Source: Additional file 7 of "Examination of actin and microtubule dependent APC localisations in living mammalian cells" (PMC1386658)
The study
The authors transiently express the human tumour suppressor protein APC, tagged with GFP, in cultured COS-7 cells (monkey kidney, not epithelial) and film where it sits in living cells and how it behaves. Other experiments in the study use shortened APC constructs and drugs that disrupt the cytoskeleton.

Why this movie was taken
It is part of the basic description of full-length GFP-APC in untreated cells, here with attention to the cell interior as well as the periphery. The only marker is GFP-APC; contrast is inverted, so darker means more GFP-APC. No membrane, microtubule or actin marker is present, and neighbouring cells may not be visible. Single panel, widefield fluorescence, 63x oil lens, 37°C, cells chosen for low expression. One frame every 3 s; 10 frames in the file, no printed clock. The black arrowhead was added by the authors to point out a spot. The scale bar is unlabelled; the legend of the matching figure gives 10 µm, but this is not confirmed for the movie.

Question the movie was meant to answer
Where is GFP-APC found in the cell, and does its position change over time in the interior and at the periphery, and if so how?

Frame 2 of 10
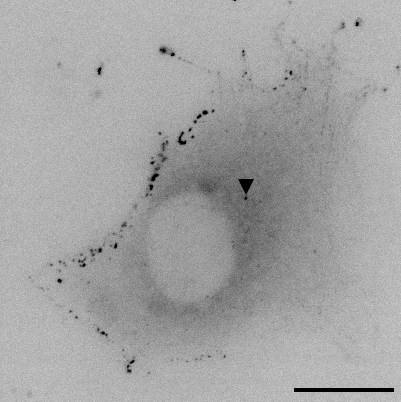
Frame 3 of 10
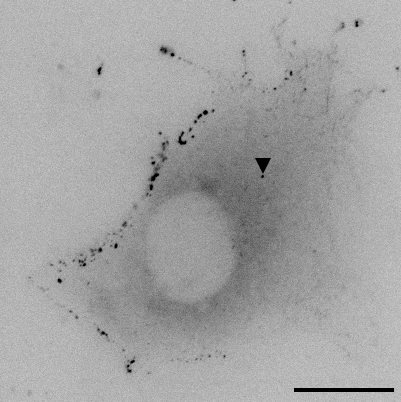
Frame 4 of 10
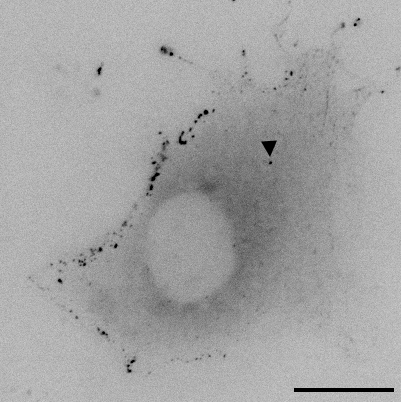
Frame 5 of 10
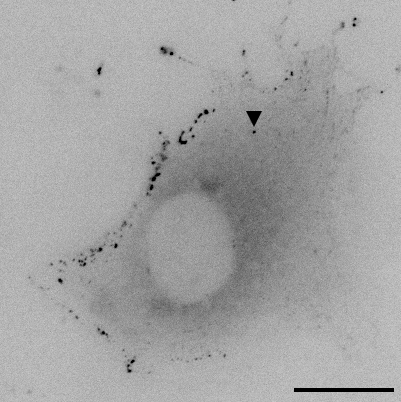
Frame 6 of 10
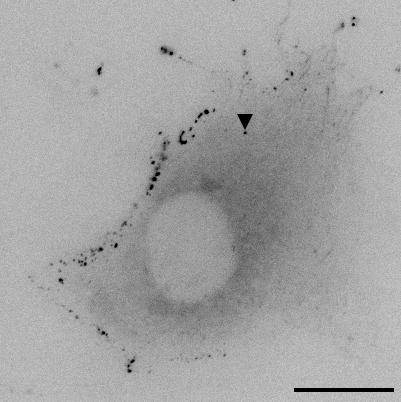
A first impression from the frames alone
One interior APC granule switches from a fast outward run to slow, confined back-and-forth motion without changing its compact form. Frames: the compact spot moves outward in frames 2-5, with its largest step (about 3.5 µm in 3 s, taking the bar as 10 µm, or about 1.2 µm/s) between frames 4 and 5. In frames 6-9 it takes steps of only about 0.5-1.1 µm within a region about 2 µm long, reverses between frames 7 and 8, then shifts outward by frame 10. Knowledge: the fast phase is in the range of microtubule motors and about three times faster than the APC comets of a companion movie. Inference: this APC is probably a discrete motor cargo in the interior, unlike APC riding growing microtubule ends. The switch looks like a change of motor, track or tether, because the particle does not disperse. Only one granule is seen.

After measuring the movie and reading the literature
Fast APC granule slows near cell edge
One bright dot of the tumour suppressor APC (1 dot in 1 cell, 8 measured steps) makes three large jumps through the cell and then five smaller, turning ones; the fast transport was already reported by the authors, and the cause of the slowing is untested.

What cannot be tested comes first. The movie has no microtubule or motor marker, and the nocodazole movie and figure follow peripheral APC. Motor, track and tether are therefore inferences. The evidence is one granule in one cell, eight steps; 0 of 5 other opened movies gave a usable second example.

What is seen: most GFP-APC sits in stationary puncta at the cell edge, while one compact interior granule, marked by the authors, moves. Its steps are 27, 16 and 35 pixels, then 9, 9, 11, 5 and 9, with a turn and a reversal. Drift is below one pixel, and no other spot in the measured interior is bright enough to be confused with it. The drop in step size is real for this particle, though its statistical support is post hoc (p = 0.013).

Several measurements go against the first reader. 'Confined' is unsupported: the later positions spread as a random walk would (p = 0.35), in a test with 50% power. The directed run is only three steps and does not by itself exceed random directions (p = 0.14). 'Unchanged form' is limited by clipped pixels, and in frame 1 the compact spot is missing. The later steps are as large as those of APC comets in S6 (about 6.3 pixels per frame), so they are slow only relative to the first three.

Absolute speeds are uncertain. Binning, the apparent enlargement of S3 and the authors' 2-3 µm/s favour about 0.2 µm per pixel; comets give 0.16 (0.11-0.21); the printed 10 µm bar and narrow puncta favour 0.10. Peak speed is thus 1.2-2.4 µm/s at 3 s per frame. Figure 5I-L shows frames 2, 4, 6, 8 labelled 10 s apart, implying 5 s per frame and lower speeds.

The best explanation is intermittent motor-carried cargo (80%), as the source paper already proposes for fast puncta. The slowing could be crossing tracks, opposing motors, detachment, a tether, end-riding or undersampling; nothing here separates these.

The closest paper is the source itself, which prints this granule and reports fast and immobile puncta but, in the passages I read, not the change within one granule. Outside it, KIF1C binds GFP-APC and moves reporter mRNA at 2.6 µm/s, with directed and diffusive tracks, and run-and-pause motion is called a hallmark of intracellular transport. What remains new is one unremarked slowing in one granule: a minor case of a known kind.

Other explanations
1) One motor-driven process with track changes or opposing motors, undersampled at 3 s (no second state): out-and-back moves look slow; fits the turns at frames 5-8. About 40%, a subset of motor cargo; untested.
2) Detachment then passive diffusion: small steps fit a random walk (p 0.35-0.41), but imply about 0.07-0.27 µm2/s at 0.10-0.205 µm/px and 3 s, fairly high for a large granule. About 15%; untested.
3) Tether or confinement: spread is not below random-walk expectation; power limited. About 10%.
4) Different particles entering focus: no second bright interior spot per frame, similar signal; but frame 1 lacks the compact spot. About 5-8%.
5) Riding microtubule ends: excluded by speed only for the large steps; the small steps overlap comet speed, so end-riding after frame 5 is not excluded. Under 5% for the whole track, about 10% for the later part.
6) Drift or arrow artefact: drift <1 px, spot separate from the arrow; excluded.

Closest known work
PMC1386658 (source, opened): nearest. Same granule, same fast motor-like reading, and immobile puncta as a class. Left over: the change from large to small steps within this one granule.
PMC8594469 (opened, passages): KIF1C co-precipitates with GFP-APC; reporter mRNA moves with KIF1C at 2.6 µm/s over about 22 µm; long/directed and short/diffuse tracks are separated; the authors suggest a motor-to-anchor switch at the periphery. Differs: follows mRNA/KIF1C, not interior GFP-APC granules.
PMC12937800 (opened, passages): vesicles switching between directed runs and diffusive pauses is called a hallmark of intracellular transport. Differs in cargo (Rab6A, Rab5).
PMC4895226 (opened, passages): APC localisation and kinesin-1/kinesin-2; the passages returned gave no particle speeds.
PMC10662051, PMC12527917, PMC12551710: abstracts only, not opened.

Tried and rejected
Drift: <1 px. Identity swap: no second spot bright enough. Confinement: not distinguishable from a random walk, 50% power. Scale: my first view that the bar is clearly 20 µm was too strong; the comet test gives 0.16 µm/px (0.11-0.21) and puncta width suits 0.10. S13 as replicate: linking of dense puncta is unreliable. Automatic search for similar granules in S3, S6, S9, S10: too many false candidates. Residual-spot counts dominated by noise and comets. S3 arrowed spot: too crowded to track automatically, not used for calibration. S10 as nocodazole test: no such granule seen in frames viewed.

